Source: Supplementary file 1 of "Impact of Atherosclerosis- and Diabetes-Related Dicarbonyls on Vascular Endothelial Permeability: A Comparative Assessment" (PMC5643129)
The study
The authors compare how three reactive dicarbonyls, malondialdehyde (MDA), glyoxal and methylglyoxal, act on cultured human EA.hy926 endothelial cells, testing barrier function, movement of the cell edge, cytoskeleton and protein modification.

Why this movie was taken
It is the untreated control for a set of four movies; the other three show cells given 250 µM of one dicarbonyl. Cells were grown to subconfluence on a gelatin-coated slide and washed into HBSS; treated cells were exposed for 4 h before filming, and this control received no dicarbonyl. Single-panel phase contrast, 40x objective, 37°C, no fluorescent marker. One frame every 20 s for 1 h (180 frames). No scale bar or clock is printed. Lamellipodia are the thin sheets of cortical cytoplasm at cell edges.

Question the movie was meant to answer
Without any dicarbonyl, how do the edges of subconfluent endothelial cells behave over an hour, and what happens between neighbouring cells?

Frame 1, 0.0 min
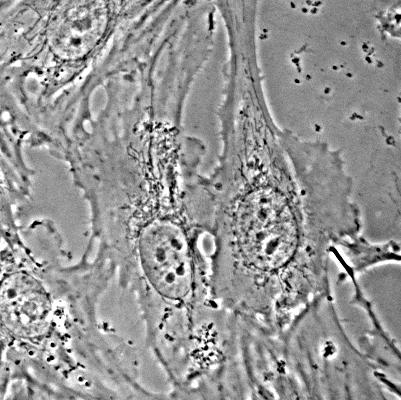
These are living EA.hy926 cells, a human endothelial line, spread on gelatin with room left between them. Each cell must do two jobs with one actin cytoskeleton. At free edges, Arp2/3-driven actin polymerization normally pushes out lamellipodia, while myosin contraction and adhesion turnover pull them back. Where two edges meet, endothelial cells generally build VE-cadherin junctions that seal the barrier. Dicarbonyls modify proteins and could disturb either job, so this untreated control sets the baseline for how edges advance, retract and close gaps.

At the start the cells look healthy and well spread: flat oval nuclei hold dense nucleoli, and threadlike organelles, probably mitochondria, crowd around them with dark granules. The central-right cell is polarized, with a long tapered arm and, beside its nucleus, a broad organelle-poor lamella whose scalloped margin faces bare substrate, as expected of a lamellipodium. The monolayer is incomplete. Large gaps separate the left-hand cells, and smaller oval openings, probably holes between overlapping or touching sheets, lie near the upper-left cell, though large vacuoles could look similar. Thin strands near the right-hand cells may be retraction fibres or slender processes. One frame cannot show which edges are advancing, so the open gaps are the places to watch.

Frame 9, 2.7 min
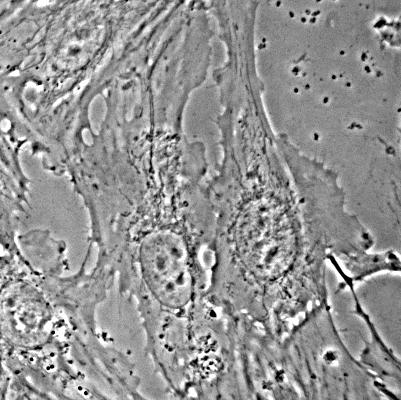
The cells are remodelling their edges locally, advancing in some stretches and retreating in others, without moving as whole bodies; the nuclei shift only with field drift. The central-right cell's lamella advances along its lower margin, toward the neighbouring process, while its upper corner draws back, so it changes shape more than area. Such asymmetry probably reflects Arp2/3-driven assembly winning at one sector while retrograde flow and contraction win at another.

The clearest gain is in the gap beside that cell's long arm. A dark fold on the facing cell's edge, probably an upturned ruffle, disappears within about a minute, and the thin sheet then spreads across until it nearly meets the arm, narrowing the upper gap to a slit. Phase contrast cannot show whether a junction has formed. The small lobe lower in this gap also ruffles briefly, around 1.3 min.

The large left-hand gaps stay open, and the oval openings by the upper-left cell hardly change.

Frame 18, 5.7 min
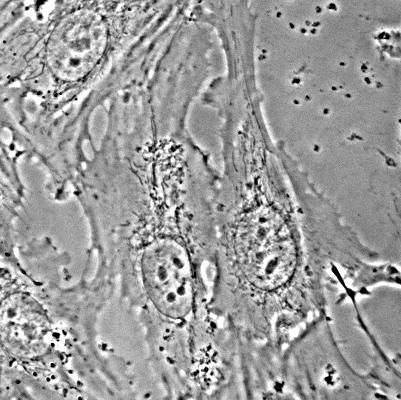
The facing cell and the arm now narrow the gap between them from both sides. The arm sends out a bulging sheet that carries a dark fold from about 2.7 min, and together the two edges pinch the gap into a small upper pocket and a larger lower opening, joined only by a thin slit. At the lower end the facing cell's lobe settles against the arm's base behind a margin that is darkly folded from about 3.3 min. By 5.7 min roughly half of the gap's starting area remains. The folds are probably ruffles, where actin assembly continues but the membrane lifts instead of gripping the gelatin. Contact does not yet prove a sealed junction.

The central-right cell's lamella, by contrast, now loses ground overall: its convex upper margin draws back to a nearly straight line, and the ruffle at its lower corner fades by 5.7 min. Contraction and retrograde flow probably outpace polymerization there.

The dark strand beside this cell grows a short side spike from about 4.0 min, suggesting it is a live process rather than a passive retraction fibre. In the large left-hand gap, a blunt protrusion, probably from the upper-left cell, starts from the upper rim by about 3.7 min and has a darkly folded tip by 5.7 min; most of the gap stays open. Sharper nucleoli reflect refocusing.

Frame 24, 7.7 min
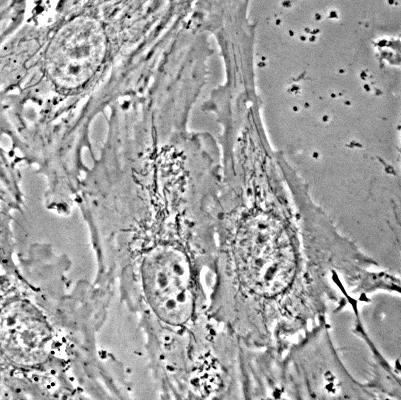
The facing cell converts folded membrane into spread lamellipodium. The dark ruffle on its lower lobe persists to about 7.0 min, then flattens by 7.7 min as a thin sheet fills the lower wedge of the opening beside the long arm. Actin assembly probably continued throughout, with the membrane regaining adhesion to the gelatin. At the opening's upper end, the arm's own bulging sheet keeps a dark fold and holds its ground without quite meeting the facing cell, so both neighbours are narrowing this gap.

In the large left-hand gap, the upper-left cell's blunt protrusion widens and pushes inward behind a dark, folded tip, so here a ruffling front advances all the same. Opposite it, the lower-left cell's pale lobe loses a small dark fold but keeps its outline, and another lobed sheet covers the gap's lower end, where the narrow slit disappears. This could be closure or overlap.

The central-right cell's lamella still recedes slightly but keeps a dark, ruffle-like lower tip, so its ruffling had not ended. The neighbouring strand's side spike darkens, probably reflecting continued remodelling.

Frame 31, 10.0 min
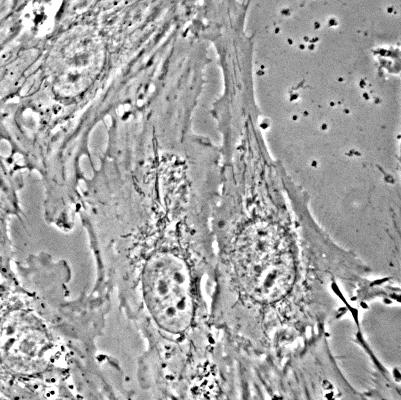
The central-right cell keeps losing ground at its free edge: the lamella's nearly straight margin becomes a smooth concave arc hung between the arm and the lower corner. Such an arc suggests cortical tension pulling the membrane between adhesion sites, with polymerization too weak to oppose it. A small dark body with a bright rim appears abruptly on the arm's outer edge at about 8.7 min, shifts for about a minute and then stays put; a drifting particle that has landed fits this better than a fold or bleb of the cell.

Between this cell and its facing neighbour, the lower lobe raises one more dark ruffle at about 8.3 min, flattens by 9.3 min and lies close against the arm, but a line of small bright breaks remains, suggesting incomplete apposition. The arm's own sheet withdraws and its fold shrinks to a dark spot, so the pinched gap reopens into one continuous channel. Below the nucleus, the row of bright gaps hardly changes.

In the large left-hand gap, the blunt protrusion holds its dark, folded tip, while the pale lobe opposite develops a dark, curled margin from about 9.3 min but hardly advances: spreading has reverted to ruffling.

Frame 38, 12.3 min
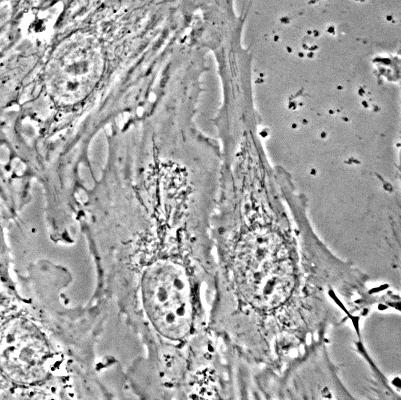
The cells now close the large left-hand gap mainly from its upper end, so edge advance has moved to a new site. The cell along that gap's outer side pushes a thin sheet into the rounded upper corner from about 10.3 min. A dark fold rises on it by 11.3 min and pales by 12.3 min, leaving the opening tapered. This sequence suggests Arp2/3-driven spreading, a brief ruffle where adhesion lagged, then flattening. Lower in the gap, the pale lobe loses most of its curled margin late in the interval yet gains little ground, so flattening a ruffle does not guarantee advance. In the gap below, another sheet widens toward the lower-left cell.

The central-right cell regains a small, irregular lamellipodium at its upper corner, while the concave arc below it persists; protrusion can probably restart locally despite cortical tension. Some breaks along the arm's contact shrink, but the bright gaps below its nucleus remain.

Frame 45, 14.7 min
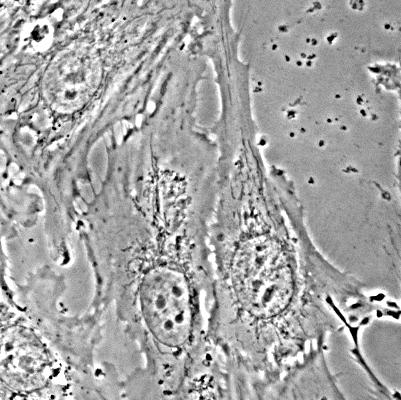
The large left-hand gap is now being invaded from two sides, and ruffling accompanies the advance here. The upper-left cell's blunt protrusion pushes deeper into the gap, by more than the field drift, and tapers as it goes. Its tip keeps remodelling: a dark crescent opens into an arched, then ring-like fold by about 13.3 min, pales around 14.0 min, and re-forms as a curl on one side by 14.7 min. Actin assembly probably continues while the membrane repeatedly lifts and only partly re-adheres. Beside it, the outer cell's sheet fills much of the rounded corner as a ruffled lobe, but a bright cleft still separates the two cells. The pale lobe lower down flattens without clear gain.

The central-right cell's upper corner, where protrusion had restarted, develops dark folds by 14.0 min, while the concave arc below holds. Beside its arm, the lower rim of the opening ruffles from about 12.7 to 13.3 min, then flattens and moves up, so the opening shortens. Near the upper-left cell the larger oval opening keeps its shape, but a dark fold rises at the edge of the smaller oval below it by 14.7 min, so membrane is starting to move into that space.

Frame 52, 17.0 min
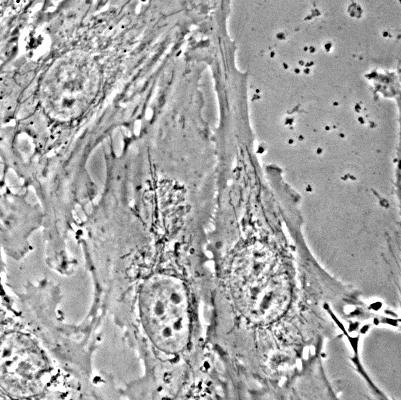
The cell along the outer side of the large left-hand gap now advances fastest. Its ruffled lobe becomes a broad, thin sheet that runs down into the gap, well beyond the field drift, and the bright cleft beside it shrinks. Actin assembly there is probably coupled to substrate adhesion. The neighbouring protrusion makes little further ground: its curl opens into a ring-like fold around 16.0 min, then pales. The pale lobe below also fails to advance, so adjacent edges clearly behave independently.

The central-right cell's restarted corner protrudes along its own arm. Its folds darken until about 16.3 min, then flatten into a small, dark-rimmed lamellipodium, while the concave arc below barely moves. Across the arm, sheet spreading fills the opening's lower end and narrows it, so the earlier rim ruffling was followed by real closure. Yet the bright breaks along the arm's base look larger, suggesting that this contact loosens locally even as the opening above it closes.

Beside the upper-left cell, the fold in the small oval darkens, then flattens from about 16.0 min into a sheet that fills that oval and starts to cover the lower end of the larger one. These ovals are therefore real holes that membrane can enter, rather than vacuoles.

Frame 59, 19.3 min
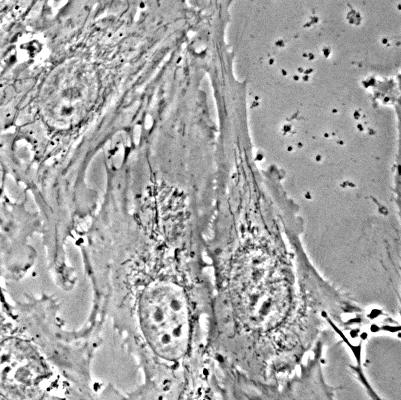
The two cells entering the large left-hand gap keep advancing, while the edge facing them gives way. The outer cell's sheet moves well beyond the field drift, but its tip now curls into a dark-rimmed, ring-like fold, so protrusion probably continues as substrate adhesion lags. The blunt protrusion beside it lengthens again after its pause and keeps a dark tip. Below them, the pale lobe withdraws slightly, and its margin stays jagged. The small points may mark lingering adhesions as the membrane between them pulls back, though short protrusive spikes could look similar.

The central-right cell's regained corner keeps creeping along its arm, more slowly than before. Its dark rim breaks into smaller folds, and a little rounded lobe forms lower down, above the steady concave arc. The opening beside the arm narrows, and the contact below it remains beaded with bright breaks.

Beside the upper-left cell, the two ends of the larger oval behave in opposite ways. At the lower end the new sheet, with a dark fold at its front from about 18.0 min, covers roughly a third of the hole. At the upper end a narrow slit rounds out into a wider opening, so its walls are being drawn apart. The dark body that appears suddenly inside it at 18.0 min is probably a particle settling, not membrane.

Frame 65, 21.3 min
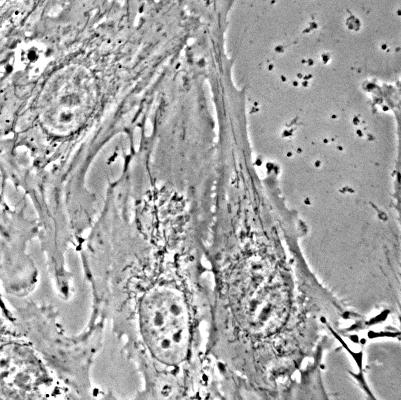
Two thin contacts come apart over this interval, although protrusion continues nearby. Beside the upper-left cell, the thin partition between the widened upper opening and its larger neighbour fades at about 20.0-20.7 min. The openings merge, leaving a taut dark strand along one side, while the small dark particle inside stays fixed to the substrate. Tension probably thinned the partition and pulled it apart; the sheet at the lower end of the hole remains, so the hole is torn at one end while covered at the other.

The central-right cell also draws back the lower corner of its concave arc from the dark strands. Fine, short threads span the retreating margin, probably retraction fibres held by remaining adhesions. Higher up, its upper lobe keeps creeping along the arm behind a dark fold, while the lower lobe folds from about 20.7 min without clear gain. The neighbouring dark strands thicken and reshape.

In the large left-hand gap, the outer cell's sheet still advances well beyond the drift, now with a dark fold at its side. The blunt protrusion gains only slightly and narrows, while the jagged lobe retreats a little more.

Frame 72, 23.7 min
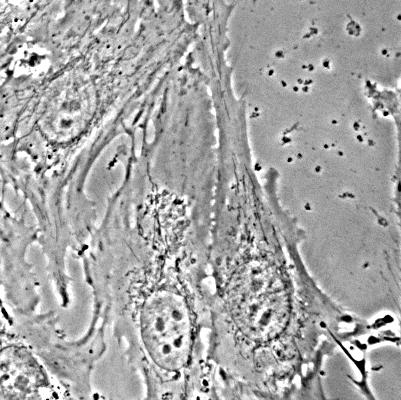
The central-right cell relaxes its two ruffled lobes into flatter membrane, but gains no further ground. The upper lobe's slow climb along the arm ends at about 22.0 min; its dark folds then pale, leaving a smoother, grey lobe that still juts along the arm. The lower lobe flattens over the same period into a thin, irregular edge without clear advance. Actin assembly probably continues at both, but flattening here only spreads membrane that was already in place. The concave arc holds.

Beside the arm, the long bright opening breaks into short segments, so the two edges seem to meet at several points rather than zip shut from one end. Small clefts look brighter near its upper end, though focus also shifted.

In the large left-hand gap, the outer cell's dark fold pales as its sheet flattens, and the blunt protrusion lengthens slightly beyond the drift into a narrow tip. The merged opening stays open, and its inner border smooths, consistent with tension. The dark strands bead into rounded swellings, so they remain active or unstable processes.

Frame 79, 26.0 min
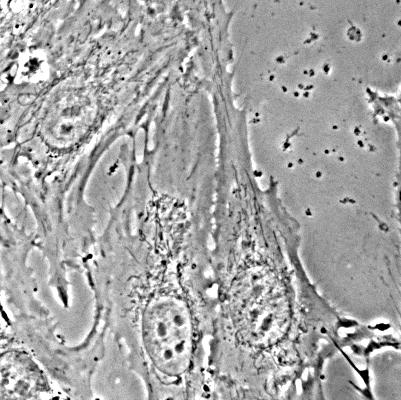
The central-right cell's two lobes now swap behaviour. The upper lobe, which had just gained ground, pulls back slightly relative to the field drift and narrows to a dark-sided point. The lower lobe, stalled before, spreads into a smooth, thin convex sheet by 26.0 min. Neighbouring sectors probably tune actin assembly and substrate grip separately, so neither gain is lasting.

Below them the concave arc draws in modestly at its lower half. From about 24.7 min a short dark notch marks its margin, perhaps a lingering adhesion or retraction fibre holding one point while the membrane beside it recedes. The adjacent strands lose part of their beading and thicken into longer segments, so the swellings were reversible.

Along the arm, the contact remains beaded, and one bright break above the nucleus widens, so multipoint contact has not become a continuous closure. In the large left-hand gap, the blunt protrusion stops advancing and its tip sharpens, suggesting slight withdrawal.

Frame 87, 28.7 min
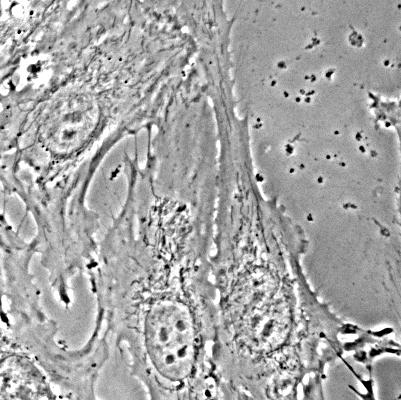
The central-right cell abandons one protrusion while keeping the other. Its upper lobe, which had narrowed to a point, is drawn back into the arm. Contraction and retrograde flow probably outran assembly there once its grip weakened. The lower lobe extends a little beyond the drift, then raises a dark, curled fold by about 28.3 min, so smooth spreading again gives way to ruffling. The concave arc below barely moves, but its lower margin becomes more scalloped, perhaps tension bowing the membrane between small adhesions.

Beside the upper-left cell, the thick upper partition between the merged opening and the neighbouring slit draws down, leaving fine threads across the space. This resembles the earlier rupture and suggests thin sheets failing under tension, with remaining attachments acting as tethers.

In the large left-hand gap, the blunt protrusion now withdraws relative to the drift, supporting the retreat suggested earlier. Along the arm, the brightest break beside the nuclei narrows, yet the contact stays beaded.

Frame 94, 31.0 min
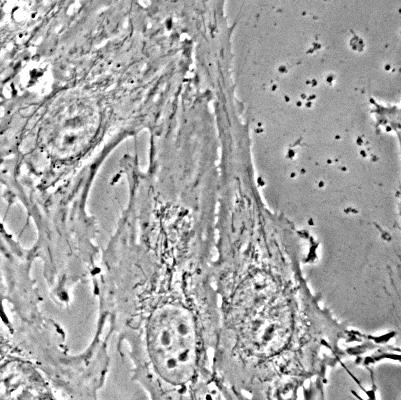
The central-right cell keeps assembling membrane at its lower lobe, but most of it now lifts upward instead of spreading. The dark fold there is unsteady at first, paling around 29.3 min and returning by 30.0 min. A second fold appears above it by 30.7 min, and by 31.0 min the two nearly join into a thick rim with a bright halo, as expected of tall, folded membrane. The lobe's tip gains only modestly beyond the drift, so actin assembly probably persists where grip on the gelatin is weak. The concave arc directly below barely moves, keeping this activity confined to one short sector.

In the large left-hand gap, the blunt protrusion keeps withdrawing and its dark tip shrinks to a spot, while the facing margin gains small dark folds without clear advance.

Beside the upper-left cell, membrane seems to fill the narrow space outside one tether, leaving a smooth-edged slit with another thread still spanning the opening. Limited repair may therefore follow rupture. The contact along the arm remains beaded, and the dark strands flatten into longer, thinner segments.

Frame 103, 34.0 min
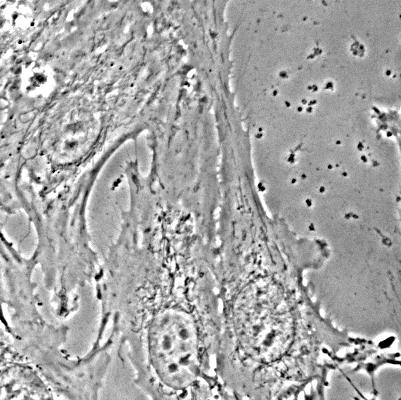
The central-right cell finally turns its tall fold into real forward spreading. At about 31.4 min a thin pale sheet appears beyond the thick rim. The rim then opens into a broken ring and pales by 33.0 min, leaving a broad lamellipodium that gains clear ground beyond the field drift. Actin assembly had probably continued inside the fold, and the advance came once the membrane settled back onto the gelatin. The gain is short-lived in form: a new dark fold rises at the tip by 33.4 min and broadens by 34.0 min. The concave arc just below stays put, its bright scallops intact.

In the large left-hand gap, the blunt protrusion reverses its withdrawal, lengthening beyond the drift with new folds around its tip. The facing margin also loses some folds as a pale sheet bulges inward, so retreat here was not final.

Beside the upper-left cell, the sheet that covered the lower end of the merged opening has drawn back to its margins, so the hole now reaches down to a tapered tip with a few bright breaks.

The dark strand swells again at its far end, now into a rounded bulb. The contact along the arm remains beaded.

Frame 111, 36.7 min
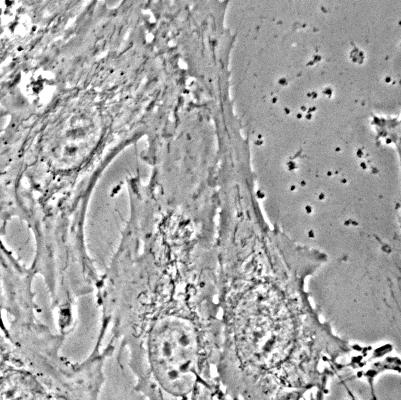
The central-right cell loses the advance its lobe had just made. The tip fold darkens until about 34.4 min and flattens into a grey sheet by 35.0 min, but from about 35.7 min the lower bulge draws back, leaving a pointed triangle with a dark tip. Flattening here precedes collapse rather than a lasting gain, so the membrane probably settled without enough adhesion to resist retrograde flow and contraction. The concave arc holds.

In the large left-hand gap, the blunt protrusion continues beyond the drift and nearly reaches the facing sheet, almost dividing the space in two. Its compact, dark tip suggests folded membrane rather than a flat lamellipodium, and no sealed contact is visible.

Beside the upper-left cell, membrane pushes into the slit outside the tether. A small fold appears by 34.4 min, changes shape repeatedly and narrows the slit's middle by 36.7 min, strengthening the case for local repair after rupture. The tether remains. The dark strand's bulb stretches into a longer segment, so that swelling too was reversible.

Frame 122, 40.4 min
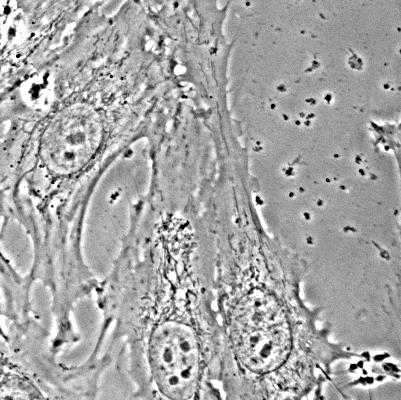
The last tether across the merged opening beside the upper-left cell gives way, so the cells lose the local repair I described earlier. The thread is still stretched at 37.4 min, faint at 38.0 min and gone by 38.4 min. The slit it bounded then joins the main opening, leaving a dark stub below and a smooth outer border. Tension probably outlasted the strand's strength or attachment. From about 39.0 min a small dark body forms on the upper rim, perhaps recoiled membrane, a fold or a bleb.

The central-right cell also finishes withdrawing its triangular protrusion: the dark tip shrinks after 38.0 min, leaving only faint trails by 40.4 min. Small dark-tipped spikes now interrupt the formerly steady concave arc. They may be new protrusions or adhesions holding points of the edge.

In the large left-hand gap, the blunt protrusion lengthens beyond the drift, and its tip spreads into a forked foot that appears to touch the facing sheet. Contact or overlap is likely, but space remains around it. Sharper nuclei and mitochondria reflect refocusing.

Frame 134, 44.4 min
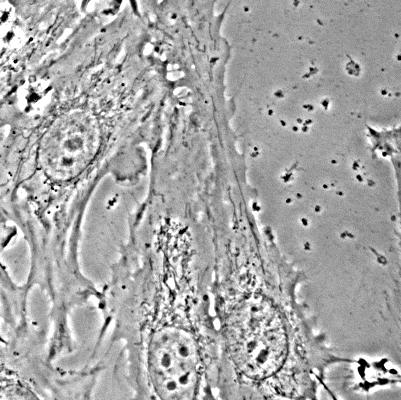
The upper-left cell begins to reclaim the opening it had just lost. The small dark body on its upper rim grows steadily, opens into a dark-edged lobe by 41.7 min and broadens downward, becoming a pale sheet with a thin, scalloped rim by 44.4 min. This supports the ruffle reading over recoiled membrane or a bleb, since a bleb would normally be smoother and inflate within seconds to a minute. Arp2/3-driven assembly probably restarted where tension eased after the tether broke. A bright slit still separates the sheet from the opposite border, and most of the opening remains.

The adjacent left-hand oval opening, long quiet, raises a dark fold from about 43.0 min, so protrusion is possible there too.

In the large left-hand gap, the protrusion's forked foot pales and tapers, without clearly sealing the gap. The central-right cell's arm fills a bright notch beside the small dark body on its edge, leaving a little fold, while spikes along the concave arc soften.

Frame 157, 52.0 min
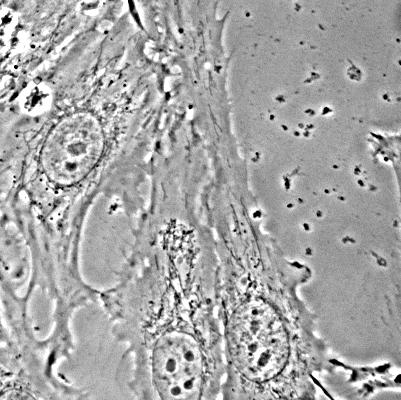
The upper-left cell reclaims much of the merged opening while the neighbouring cells lose a partition elsewhere. Its lobe broadens, raises a jagged dark fold by 47.0 min, flattens by 48.0 min, ruffles again around 49.4 min, and then extends as a thin sheet to the attached particle. So far it has held its ground through each cycle, probably because new adhesions form under it. The bright slit beside the opposite border closes at its upper end and shortens, suggesting touching or overlapping edges there; a junction cannot be confirmed, and the lower opening remains clear.

The large left-hand gap moves the other way. The thin dark partition between it and the gap below comes free at one end at about 45 min and shortens, so the two gaps merge into one much larger space, and the remaining strand retracts by about 50 min. Its progressive shortening suggests release of tension. The blunt protrusion that had crossed the gap also draws back to a dark-edged stub at the outer side. In the adjacent left-hand oval opening, by contrast, grey, textured membrane now seems to cover most of the floor.

The central-right cell restarts protrusion on its free edge: a pale lobe appears by 50.7 min and curls into a dark ruffle by 52.0 min. The breaks beside the nuclei narrow, though the contact stays discontinuous. The knotted dark strands stretch out, again reversing their swelling.

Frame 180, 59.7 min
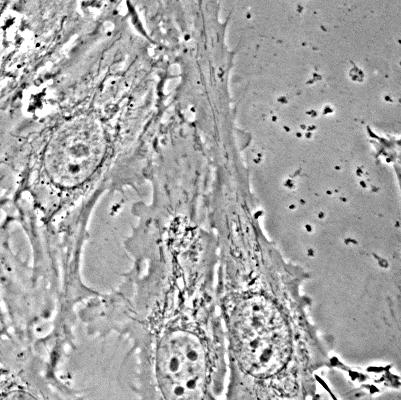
The cells end the hour still trading ground. Beside the upper-left cell, the sheet that had reached the attached particle draws back: the breaks along its far side widen from about 54.7 min, and by 59.7 min a scalloped margin leaves the particle exposed, so whatever adhesion held it was temporary. Meanwhile the opposite cell pushes rounded, ruffling lobes into the same opening from about 53.7 min, probably by Arp2/3-driven assembly. They reach furthest around 57 min and then scallop back slightly, so closure now comes from the other side but is no steadier.

In the lower-left spaces, a sheet with a ring-like fold by 56.0 min spreads into the upper part of the merged gap, and membrane seems to cover much of the adjacent oval opening.

The central-right cell's dark ruffle flattens by 53.4 min but ends as a jagged edge without lasting gain, while a small new lobe appears higher on its arm. Bright breaks beside the nuclei lengthen again into long slits.

Without dicarbonyl, then, these edges continually protrude, ruffle and retract, and contacts close and reopen. Phase contrast cannot show whether any are sealed junctions.

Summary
Spread endothelial cells balance protrusion, normally driven by Arp2/3 actin assembly, against retrograde flow, myosin contraction and adhesion turnover. Molecules are not labelled, so these causes are inferred. From the start, each edge worked in independent sectors. The central-right cell's broad lamella receded to a concave arc by 10-12 min. Its free edge then cycled through ruffling, spreading and collapse, with its largest regain around 33-34 min, and ended well short of its starting reach. Beside its arm, both neighbours narrowed the wide gap to about half by 5.7 min; it became a beaded contact by 23.7 min, never became continuous, and reopened into long slits beside the nuclei by 59.7 min. In the large left-hand gap, a blunt protrusion started by about 3.7 min and a second cell's sheet followed from about 10 min. The protrusion paused, retreated and advanced again, but after a partition failed at about 45 min this gap merged with the one below and the protrusion withdrew. Beside the upper-left cell, a sheet covered the lower end of an oval hole from about 16 min and drew back by 34 min, while thin partitions failed at 20-21, 28 and 38 min, enlarging the opening. That cell partly refilled it from 41 to 52 min, then withdrew while the opposite cell's lobes entered by 59.7 min.

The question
The movie answers this partly. Untreated edges are clearly dynamic: they protrude, ruffle and retract within minutes, and neighbouring sectors act independently. Frames at 0.0, 12.3, 34.0 and 59.7 min show a lamella lost, partly regained and lost again. Between neighbours, edges extend into gaps and come into apparent contact, but closure is local and often reversible: compare the arm gap at 0.0 with its beaded contact at 23.7 and 34.0 min, the upper-left openings at 12.3, 34.0 and 59.7 min, and the left-hand gap at 40.4 and 52.0 min. This fits other work: confluent, mostly stationary HUVEC also form and withdraw local lamellipodia around their perimeter [PMC4320108], and small Arp2/3-driven lamellipodia at junctions can overlap a neighbour and form new VE-cadherin adhesions [PMC7815704]. Phase contrast cannot show sealing or VE-cadherin junctions here, and one control field cannot show dicarbonyl effects or typical rates.

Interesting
1. The middle cell's nucleus shifts by nearly half its width relative to substrate-bound particles, toward the central-right cell and along its arm. The central-right nucleus also moves along the arm, by about a quarter of its width, while the upper-left nucleus barely moves. Slow translocation of the two cells away from the upper-left cell might stretch the thin partitions until they fail. I am confident of the shifts, less so of the cause. Drift-corrected tracking with traction microscopy or myosin inhibition would test it.

2. Protrusion resumed on the upper-left opening's rim soon after its last tether broke (about 38 min; fold from 39.0, lobe by 41.7 min). Tension release might trigger local actin assembly; in other endothelial cells, a local fall in junctional VE-cadherin at a gap activates Rac and Arp2/3 and drives such protrusions [PMC7815704]. This is one event, and the partition that broke at about 45 min was not followed by prompt refilling, so confidence is low. Laser-cutting tethers in cells expressing an actin or Rac reporter would test it.

3. Flattened ruffles sometimes advanced (33.0 min), sometimes held without gain (23.7 min) and sometimes collapsed (36.7 min). Nascent adhesion may decide the outcome. The pattern is clear; the mechanism is moderately likely. Imaging paxillin and actin by TIRF, on gelatin of different densities, would test it.

